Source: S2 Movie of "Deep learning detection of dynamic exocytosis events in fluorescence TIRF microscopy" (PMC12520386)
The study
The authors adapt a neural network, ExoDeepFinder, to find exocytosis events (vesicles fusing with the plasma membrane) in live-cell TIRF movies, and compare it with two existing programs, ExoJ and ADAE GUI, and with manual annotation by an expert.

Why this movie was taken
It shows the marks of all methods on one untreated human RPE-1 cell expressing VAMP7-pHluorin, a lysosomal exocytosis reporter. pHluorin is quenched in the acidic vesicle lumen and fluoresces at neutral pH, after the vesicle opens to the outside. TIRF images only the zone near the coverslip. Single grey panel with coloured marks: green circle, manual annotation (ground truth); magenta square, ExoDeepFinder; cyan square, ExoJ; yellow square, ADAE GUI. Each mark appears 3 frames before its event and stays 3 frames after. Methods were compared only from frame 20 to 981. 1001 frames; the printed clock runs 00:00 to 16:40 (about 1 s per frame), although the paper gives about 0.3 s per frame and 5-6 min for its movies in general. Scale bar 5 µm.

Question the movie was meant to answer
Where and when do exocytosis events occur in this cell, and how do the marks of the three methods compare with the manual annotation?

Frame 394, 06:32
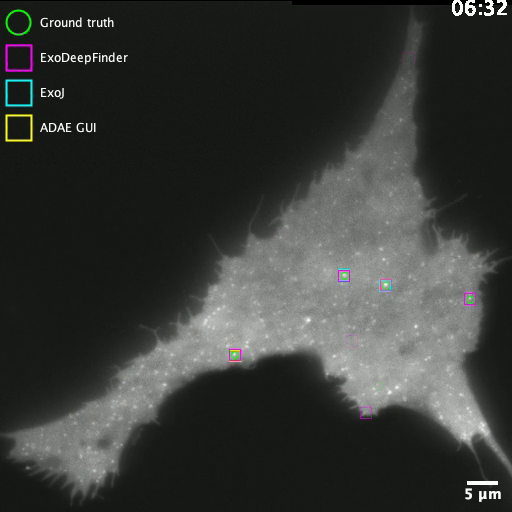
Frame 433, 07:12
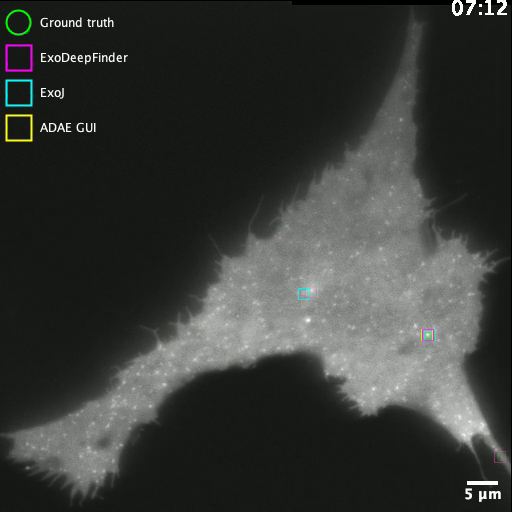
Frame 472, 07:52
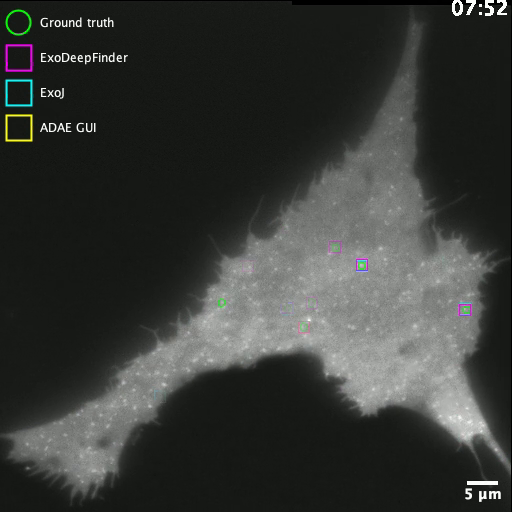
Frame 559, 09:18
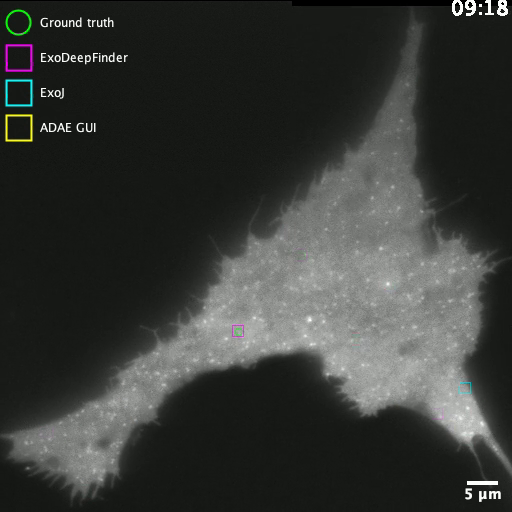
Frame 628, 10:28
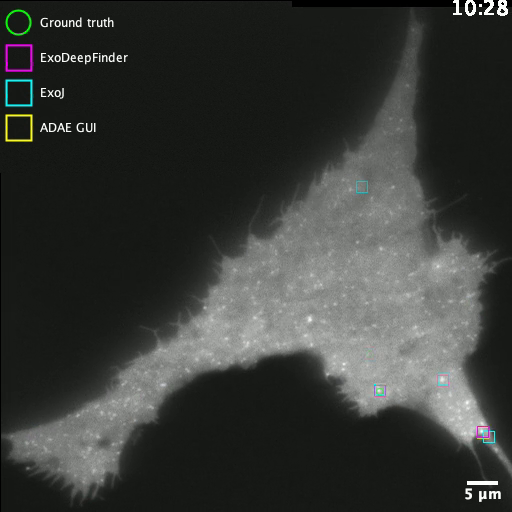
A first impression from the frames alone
Nested secretory platform: a few sub-micron fusion addresses 1-3 µm apart, reused after minutes. Seen: read by eye from the close-ups (about 0.1 µm per pixel, error about 0.3-0.5 µm), marks return to nearly the same points. One address is used at 06:32, 07:36 and 13:04 (the last an ExoDeepFinder mark on a bright flash). A second, about 1.2 µm below, is used at 05:42, 13:48 and 15:40. A third, about 3 µm to the side, is marked by ExoDeepFinder at 10:00 and holds the slow bright point at 13:20-13:28. A fourth, about 7 µm from the first, is used at 06:32 and again by the slow fusion of 09:12-09:18. The summary reported excess pairs within 1 µm. The new point is the nested layout: tight addresses inside a shared area, used in no fixed order. Established knowledge: hotspots beside focal adhesions are reported for post-Golgi carriers in HeLa cells. Inference: lasting docking or tethering assemblies, perhaps fed by a common set of microtubules. Minutes between uses argue against one vesicle reopening, but not against a long-docked one.

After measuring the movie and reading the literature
A busy fusion area; fixed addresses not proven
In one cell, 195 of 549 marked vesicle fusions had another within half a micron at a different time, where a smoothed map predicts about 145, and the named area was the busiest, but separate reused addresses inside it could not be told from simple crowding.

The test that matters most came out short. Inside the named area, close pairs number 21, while shuffles that keep local crowding give 13-15 (p 0.065-0.12). Separate fusion addresses there are therefore not established. No replicate cell, raw file or molecular marker was available, so cause is untested.

A lysosome-related vesicle carrying VAMP7-pHluorin lights up when it opens to the outside. The first reader saw flashes return to four points and proposed a nested platform of lasting addresses.

The flashes are real. I extracted 549 expert circles, and 51 of the 58 in the first minute reappear in S1, the unmarked start of the same cell. The match also shows that a frame lasts 0.46 s, so the printed waits shrink by more than half; two uses of point A are 29 s apart.

Three of the four points have at least two flashes within about 0.5 µm, on a near-dark baseline. The fourth, D, is two sites about 0.65 µm apart. B is spread over half a micron, and other events fill the gap between A and B. The points were chosen after looking.

The area itself stands out: 28 events in a 2.5 µm disc where the mean is 6.1, the most close pairs in the cell, and events in 9 of 10 time blocks.

Across the cell, 146 pairs lie under 0.5 µm and over 30 s apart, against 91-101 expected (p=0.002), and 195 of 549 events have such a neighbour, about 145 expected. Removing sites with an earlier visible punctum leaves 89 against 57.

Several results cut against sharp addresses. Fitted flash centres do not sharpen the excess, which reaches 0.75 µm (67 vs 51.5) and is not significant below 0.2 µm (11 vs 6.7). After two minutes, pairs under 0.25 µm are near chance (17 vs 15.1). Repeat events sit on earlier puncta more often (26/146 vs 36/401), and a dark docked vesicle reopening is not excluded. Waiting times show no preference. In other movies 3 of 7 panels show an excess, none of them untreated VAMP7, and my detector is permissive.

The parts of the source paper I read and the figures I saw (Figs 1, 2, S2 Fig) do not treat site reuse. Figs 3-4 and the other supplements were not opened. The nearest paper opened, on RAB6 carriers beside focal adhesions, already reports secretion hotspots. What may be new is only the sub-micron revisit count for VAMP7 in one cell. Raw movies and coordinates, which the authors share, would decide.

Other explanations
(a) Smooth density variation only, about 25%: not excluded in the named area (p 0.065-0.12); explains the cell-wide excess only if density varies at or below about 0.5 µm. Density follows mean footprint brightness (rho 0.71), so close contact or visibility may contribute.
(b) Flickering puncta or reopening vesicles, about 10% as main cause: more repeat than single events sit on a prior punctum (26/146 vs 36/401, p=0.006), although the median contrast does not differ (p=0.23). Removing such sites leaves 89 vs 56.8. A dark long-docked vesicle that reopens cannot be excluded.
(c) Local bursts: ratio under 0.5 µm is 2.0-2.3 at 5-60 s and 1.6-1.8 later, so bursts add to a lasting part.
(d) Expert placement of circles: the excess under 0.35 µm is weaker with fitted positions.
(e) Drift would blur addresses rather than create them; the clock error shortens waits.

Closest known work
PMC6605799 (opened, passages; Fourriere 2019) is the nearest paper opened: non-random exocytosis, frequent events in some regions and silence in others, hotspots next to focal adhesions, HeLa TIRF. Same: preferred areas of the membrane. Differs: post-Golgi RAB6 cargo, not VAMP7; no sub-micron revisit count in the passages read. Left as possibly new: only the revisit count (146 vs 91-101 pairs) for VAMP7 in one RPE-1 cell.
Abstract only, not opened: PMC10250740 (insulin secretion hot spots), PMC7710357 (kinesins set Rab6 fusion sites), both; PMC12077462 (VAMP7-dependent amphisome secretion at focal adhesions); PMC10883806 (HSV-1 preferential egress sites).
Memory only, not found by search: the authors' own work on clustered VAMP7 exocytosis and membrane tension, and fusion hotspots in endocrine cells. Either could make this already known.

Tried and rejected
Uniform null: too weak, confuses density with reuse (ratios 2-2.9). Side lobes of the circle detector: removed. Preferred waiting time: none (p=0.11). Printed minutes as real time: rejected. Other movies as replicates: too short, detector too permissive. D as one address: rejected. A check failed on a script error and was repeated as a check. Not run: the same pair test on ExoDeepFinder marks alone, on the authors' raw files, or on their paxillin-labelled cells.

